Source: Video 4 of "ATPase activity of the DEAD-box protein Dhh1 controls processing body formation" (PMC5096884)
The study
The authors use Dhh1 mutants, live imaging and purified proteins to ask how the ATP cycle of Dhh1 relates to processing bodies (PBs), membrane-less cytoplasmic foci containing mRNA decay factors.

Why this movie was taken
It is the solvent-only (DMSO) condition of a cycloheximide experiment. Budding yeast lacking their own DHH1 (dhh1∆) carry a plasmid expressing Dhh1 DQAD-GFP, a variant with a mutated DEAD motif (E195Q) that prevents ATP hydrolysis. Cells were glucose starved for 30 min to allow PBs to form, then mock treated with DMSO. A single panel in greyscale shows GFP, so brightness reports where Dhh1 DQAD-GFP is; small bright foci are the structures scored as PBs. Each frame is a maximum projection of 8 z-planes 0.4 µm apart. Frames are 5 min apart, 25 frames, about 2 h in total. No clock or scale bar is visible in the frames supplied.

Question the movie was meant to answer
What happens, if anything, to the Dhh1 DQAD-GFP foci over about 2 h in cells given solvent alone?

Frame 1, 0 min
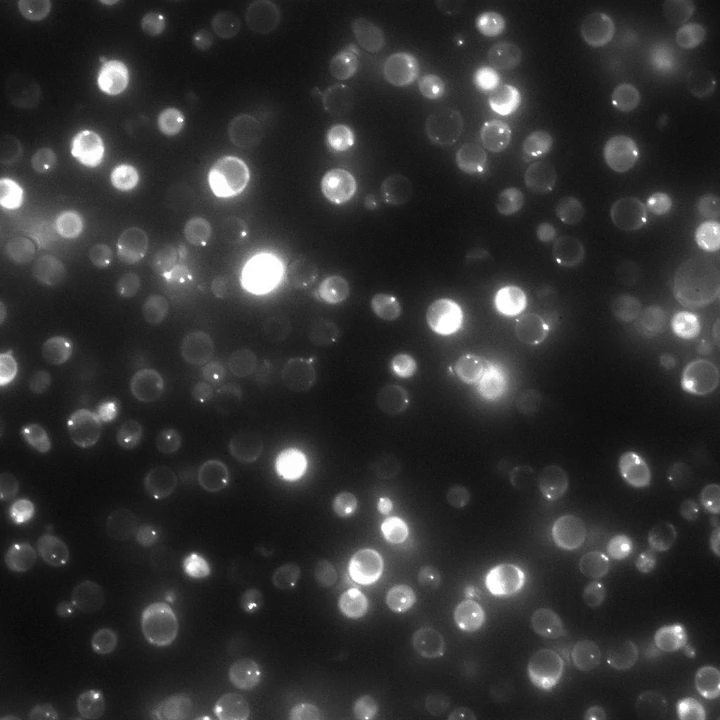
These starved yeast cells have gathered part of their Dhh1 DQAD-GFP into processing bodies, leaving the rest dispersed in the cytoplasm. From other work, Dhh1 bound to ATP and RNA favours condensation with mRNA and decay factors such as Dcp2 and Pat1. ATP hydrolysis, stimulated by Not1 of the CCR4-NOT complex, lets Dhh1 release RNA and promotes PB turnover. The DQAD protein should bind ATP and RNA but stay locked in that state. With no wild-type Dhh1 present, persistence of the foci would fit a stalled cycle. Cycloheximide, used in the matching experiment, traps mRNA on ribosomes and so cuts the supply of new mRNA to PBs; DMSO leaves that supply unblocked and shows how the foci behave without the drug.

After 30 min without glucose, many cells already hold one to a few compact foci, while others show only diffuse protein. The foci often lie in a thin rim of cytoplasm around a large dim region, probably the vacuole, which excludes the protein. Total signal varies greatly between cells, probably from differences in plasmid copy number, and the brightest cells are saturated enough to hide any foci. A single frame cannot tell whether these PBs are growing, stable or exchanging protein.

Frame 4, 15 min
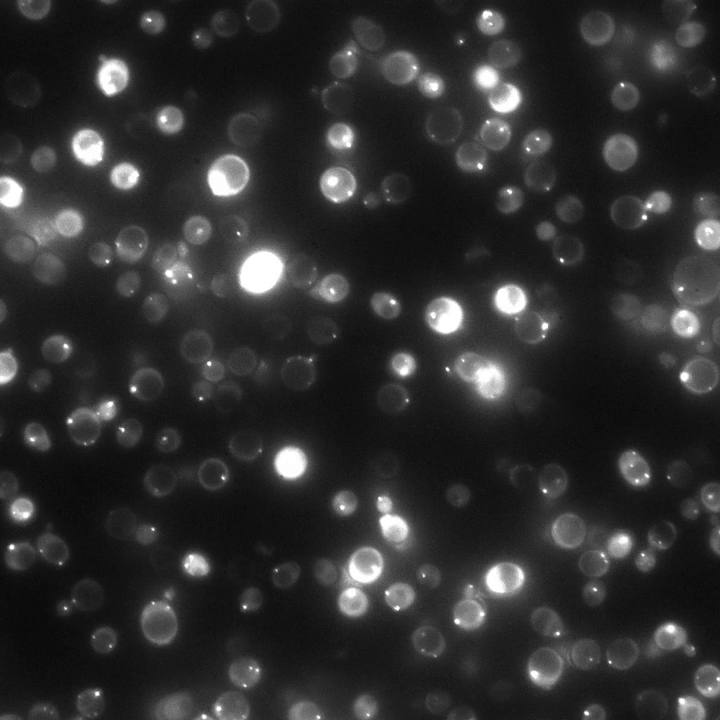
The cells keep their Dhh1 DQAD-GFP processing bodies through the first 15 min in DMSO, with no general loss of foci and no rise in the dispersed pool. That is expected while starvation keeps mRNA available to PBs, whether or not Dhh1 can hydrolyse ATP, so it says little yet about the mutation. Fifteen minutes is also too short to separate slow turnover from none.

The PBs are not fixed in place. In one oval cell, several foci clustered near one end spread out across the cytoplasm by 15 min, and in neighbouring cells foci shift from over the cell's centre to its rim. Whatever holds the RNA and protein together does not anchor the whole body, which probably drifts by diffusion in the cytoplasm squeezed around the vacuole.

A few foci look brighter and more compact, including one at the edge of a large vacuolated cell. Coalescence or further recruitment could do this, but foci overlapping in the projection or shifting in depth could too. Whether protein exchanges between foci and cytoplasm remains untested.

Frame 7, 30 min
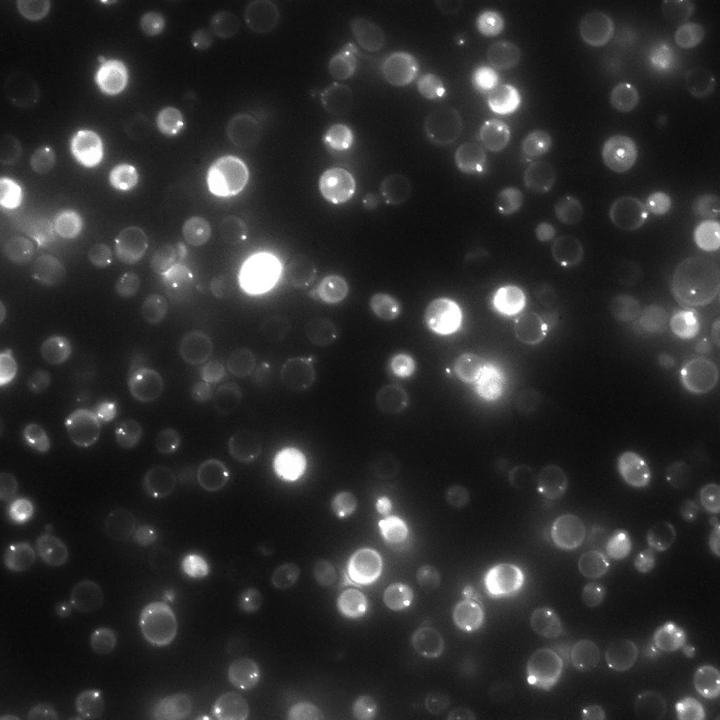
The starved cells still hold most of their Dhh1 DQAD-GFP processing bodies at 30 min, with no general loss of foci and no refilling of the dispersed pool. Assembly and loss therefore stay roughly balanced across the population, although slow exchange of molecules could hide behind this.

Individual bodies remain mobile. The oval cell's foci regroup along one side and then rearrange again, and a neighbouring rounded cell carries its foci to the opposite rim within about 5 min.

A smaller oval cell gives the first good candidate for fusion: it shows two separate bodies through 25 min and a single, brighter one at 30 min, although overlap in one frame could look the same.

The mobility makes gains and losses hard to read. One large, mostly diffuse cell shows a focus at its rim at 20 min, loses sight of it, then shows one over its centre, so the body probably moved out of the imaged depth and back. A small dim cell's focus also fades, which could be dissolution or a depth shift.

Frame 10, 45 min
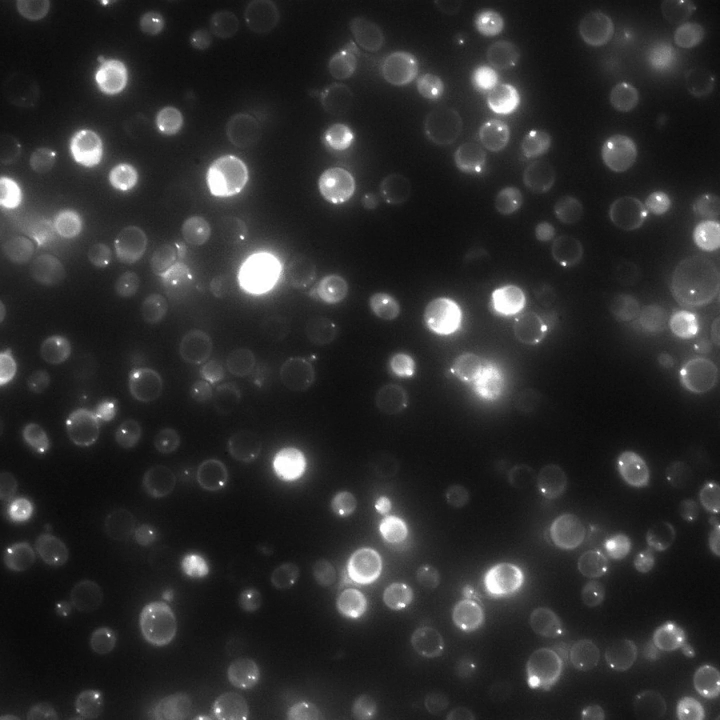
The starved cells keep most of their Dhh1 DQAD-GFP processing bodies to 45 min, and several individual bodies can now be followed rather than inferred from the population. In one rounded cell, a bright body moves from over the centre to the rim by 35 min and stays compact. A nearby small oval cell's body keeps changing position. The bodies thus hold together while moving, probably by diffusion through the thin cytoplasm.

Some bodies appear to fuse. The cell whose two bodies read as one at 30 min keeps a single body, brighter than either earlier one, through 45 min. A second cell that began with two also holds one brighter body from 35 min. Closeness does not guarantee fusion, however: a vacuolated cell's large rim body and its smaller neighbour stay separate and move apart along the rim, while another cell keeps one large and two small bodies throughout.

Losses are scattered: one cell with a clear rim focus at 30 min looks mostly diffuse by 45 min, which could be dissolution or movement out of the imaged depth. Slow turnover remains possible, but widespread disassembly does not.

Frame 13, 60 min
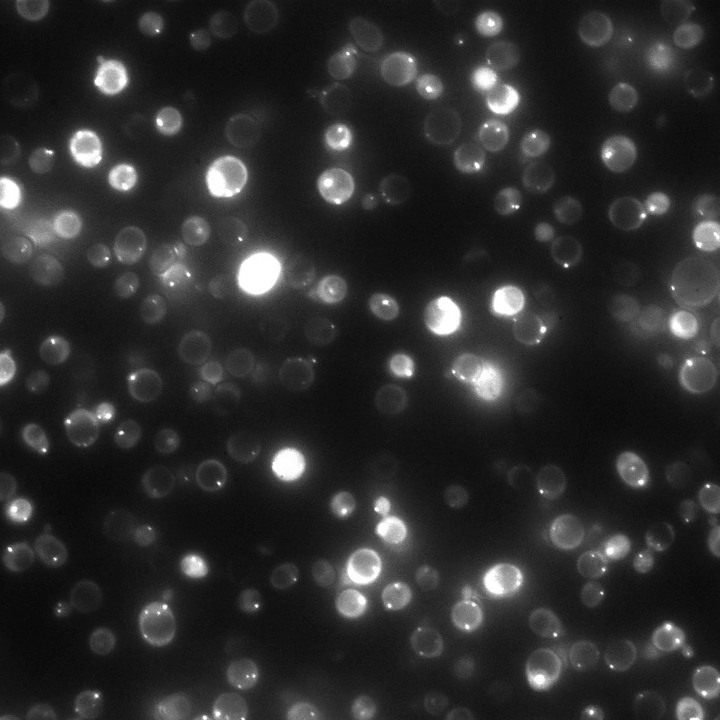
The starved cells still hold most of their Dhh1 DQAD-GFP processing bodies after an hour in DMSO, and one cell shows why a lost focus need not mean disassembly. In a large, mostly diffuse cell, the bright body shifts to the rim by 50 min, is absent at 55 min, then returns at 60 min just as bright. Its cytoplasm does not brighten in between, so the body most likely left the imaged depth rather than dissolving and reforming. A small dim cell offers the opposite case: its rim body fades in place from 45 min and is almost gone at 60 min, which could be real dissolution or a slow change in depth.

Mobility differs between cells. Bodies in an oval cell and a small round neighbour change position at every time point, whereas the large body and two small ones in a strongly vacuolated cell barely move. A thin rim does not by itself stop movement, because another such cell's single body slides along its rim by 50 min and back by 60 min.

In one cell, two small rim bodies that touch at 45 min read as one from 50 to 60 min, so they have probably fused.

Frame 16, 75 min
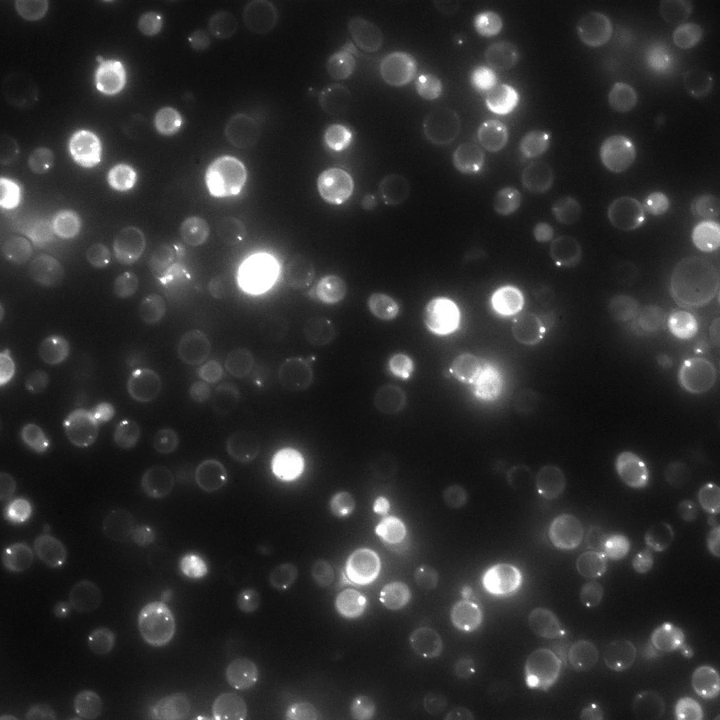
The starved cells keep their Dhh1 DQAD-GFP processing bodies through 75 min, with no general loss of foci or refilling of the dispersed pool, so whatever exchange occurs leaves the population balanced.

Bodies in some cells now seem to join. In a large, bright vacuolated cell, a small rim body sits beside a bulge of the saturated cytoplasm at 60 min. At 65 min a single, elongated and much larger body occupies that place, and by 75 min it is rounder and stands apart. A second body moving out of the bright cytoplasm and fusing with the small one would explain this better than steady recruitment, although the saturation hides the contact itself. In another small bright cell, two bodies are separate at 60 min, touch at 65 min and form one compact body at 70 and 75 min.

Apparent fusion still needs caution. A third cell's two bodies look like a single rim body at 65 and 70 min, then appear as two again at 75 min, so they probably overlapped in projection. Its vacuolated neighbour holds two bodies almost stationary, while a small round cell's body keeps relocating around the rim and stays compact.

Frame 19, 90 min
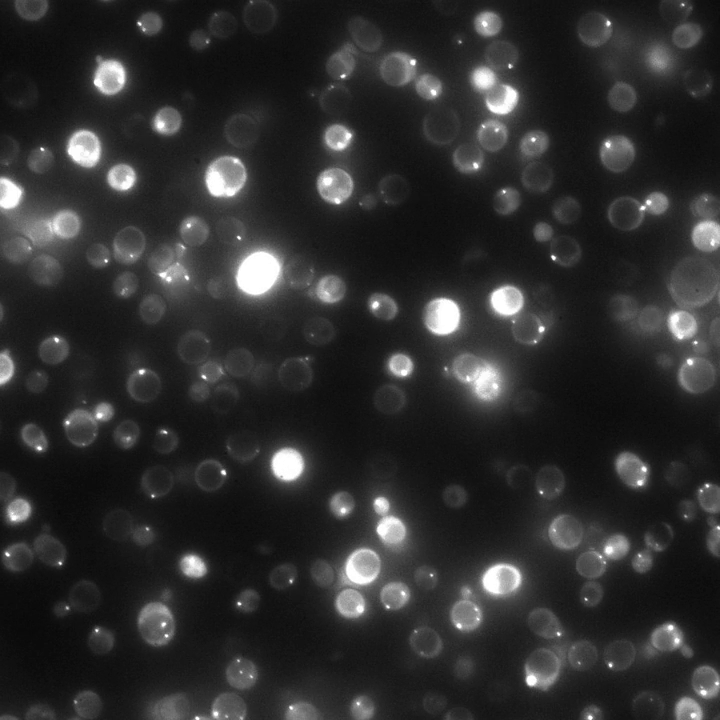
The starved cells enter the last half hour with most of their Dhh1 DQAD-GFP processing bodies intact and no sign of the dispersed pool refilling, so the balance between PBs and cytoplasm still holds under continued starvation.

One dim, strongly vacuolated cell shows again that a thin rim restricts the path of a body without stopping it. Its single body slides along the rim to a new position by 80 min and is partway back by 90 min, staying compact.

Another cell shows contact without lasting fusion. Its two neighbouring bodies separate by 80 min, touch as an elongated pair on the opposite rim at 85 min, and lie well apart again at 90 min. They may only have overlapped in the projection. By contrast, the small bright cell whose two bodies had touched at 65 min still holds one body throughout this interval, as expected if that pair truly fused. Foci remain faint or intermittent in several dim cells, with no consistent direction of change.

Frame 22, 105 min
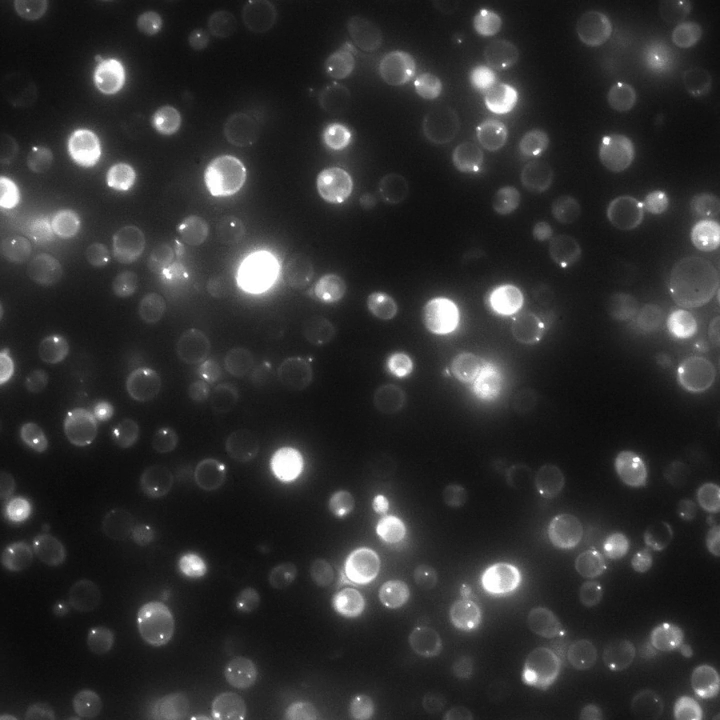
The starved cells still carry Dhh1 DQAD-GFP processing bodies after 105 min, with no population-wide loss and only a slight change in the dispersed signal. Scattered changes run both ways. One cell loses a clear rim body after 90 min. The large, mostly diffuse cell loses its body at 95 and 100 min and shows it again, large and bright, at the same side of its rim at 105 min; a neighbour regains a rim body it had shown before 90 min. Return from another depth is therefore more likely than new assembly.

Contact between bodies has mixed outcomes. In an oval cell, two bodies on one side rearrange, come close together by 100 min and move as neighbours across the cell by 105 min, yet remain distinct. In a smaller round cell, a two-lobed body lies opposite a small one at 100 min, and only two single bodies remain at 105 min, so the lobes may have fused or overlapped. A vacuolated cell's large body stays almost still meanwhile, so persistence does not depend on mobility.

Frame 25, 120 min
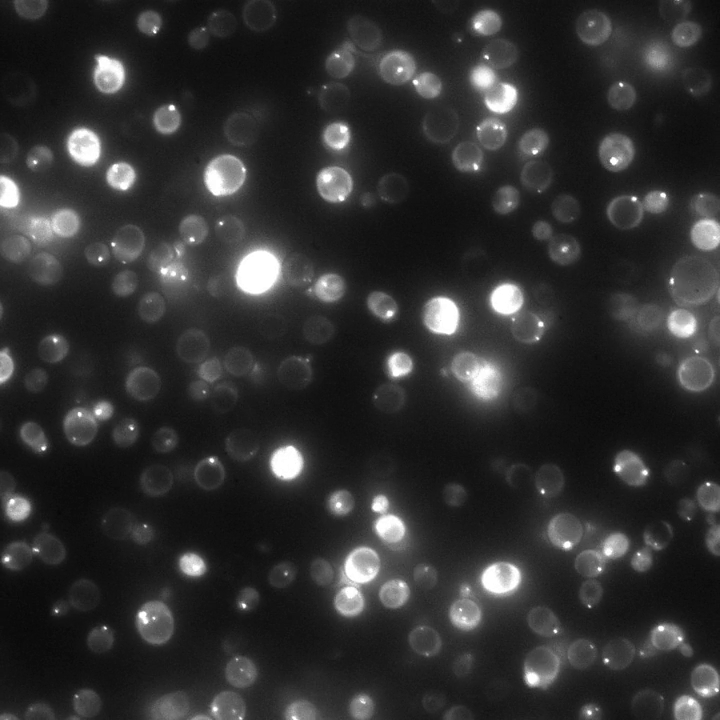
The cells finish two hours in DMSO with most of their Dhh1 DQAD-GFP still shared between processing bodies and a dispersed pool, so the solvent alone does not trigger general disassembly. Clear foci average about 1.3 per measured cell over the last 15 min, against 1.45 at the start.

The oval cell's two neighbouring bodies now part: they sit together at 105 min, reach the same rim by 110 min, and lie on opposite sides from 115 min, both compact. They were therefore still separate bodies despite their long proximity. A vacuolated cell's two rim bodies barely move meanwhile. Another large cell shows a bright rim body only at 120 min. In several cells bodies pass from the rim to over the centre as the cytoplasm looks fuller, which suggests a late shift in imaged depth, so such gains and the scattered losses are weak evidence for assembly or dissolution.

Persistence here does not test the ATP cycle: wild-type Dhh1-GFP foci also last two hours in DMSO in the matching movie. Continued starvation and mRNA supply probably suffice. Molecular exchange remains unmeasured.

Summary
Dhh1 DQAD-GFP is shared between processing bodies and a dispersed cytoplasmic pool, and this arrangement lasts the whole movie. From other work, ATP-bound Dhh1 holds RNA and promotes condensation, while Not1-stimulated hydrolysis helps release RNA and turn bodies over (PMC6366900). The DQAD mutation blocks hydrolysis, so the protein should stay RNA-bound.

At 0 min many starved cells already hold one to several foci, others only diffuse protein. Through 30, 60 and 90 min most cells keep their bodies. The dispersed signal dips by about a tenth by the middle and nearly recovers by the end, in cells with and without foci alike, so this is not evidence of release from PBs. Bodies stay mobile: some relocate within 5 min, while others barely move along the rim beside a probable vacuole. One vanishes at 55 min and returns at 60 min, probably after leaving the imaged depth. In several cells two bodies become one brighter body that stays single, from about 30, 35 and 70 min. Other pairs part again: two neighbours in an oval cell travel together at 105 min and sit on opposite sides from 115 min. One faint rim body fades in place over the first hour, a possible real loss.

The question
In solvent alone, Dhh1 DQAD-GFP foci persist for about 2 h without general disassembly. In 125 unsaturated cells, clear foci averaged 1.45 per cell in the first 15 min and 1.28 in the last 15, and the contrast of the brightest focus per cell fell by only about 5%.

The comparison movies give this meaning. Wild-type Dhh1-GFP foci persist similarly in DMSO, with brightest-focus contrast down about 13%, so persistence here does not require blocked hydrolysis. With cycloheximide the same measure fell by about 79% for wild type and 63% for DQAD; by 20–35 min it was down about half for wild type but only about a quarter for DQAD. The loss in cycloheximide is therefore due to the drug rather than to DMSO or imaging, and DQAD slows it without abolishing it.

The answer is only partial for individual bodies. Depth shifts, overlap and saturated cells hide some gains, losses and fusions, and the movie does not report whether molecules exchange.

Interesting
1. Bodies may coarsen. The oval cell goes from about five foci to two brighter ones, and other cells go from two bodies to one lasting, brighter body. Clear foci fell by at least one on average in 18 measured cells and rose in 6. Fusion is the simplest reading for the lasting cases, though depth changes could add to the counts. Confidence is moderate for fusion in a few cells and low for the population; summed 3D intensity at short intervals would test it.

2. Not every close pair fuses. The oval cell's pair parts after long proximity, and another touches at 85 min and separates by 90 min. Yeast PBs marked with Lsm4 fuse and round up rapidly in other work (PMC4522596), so these pairs may never have touched, or DQAD bodies may fuse less readily. Confidence is moderate that they stayed distinct and low that they resist fusion. Fast 3D imaging of contacts in both variants, plus photobleaching half a body, would test this.

3. Cells show no obvious growth or division over 2 h: median cell radius is unchanged within about 2%, and small bud-like projections do not enlarge, while bodies keep moving. In other work glucose starvation restricts mRNP movement and enlarges the vacuole (PMC4811765), which fits the thin cytoplasmic rims, though larger tracer particles became more mobile (PMC9996311). Confidence is moderate for little growth and low for the physical state of the cytoplasm. Restoring glucose while tracking buds, bodies and inert particles would test it.

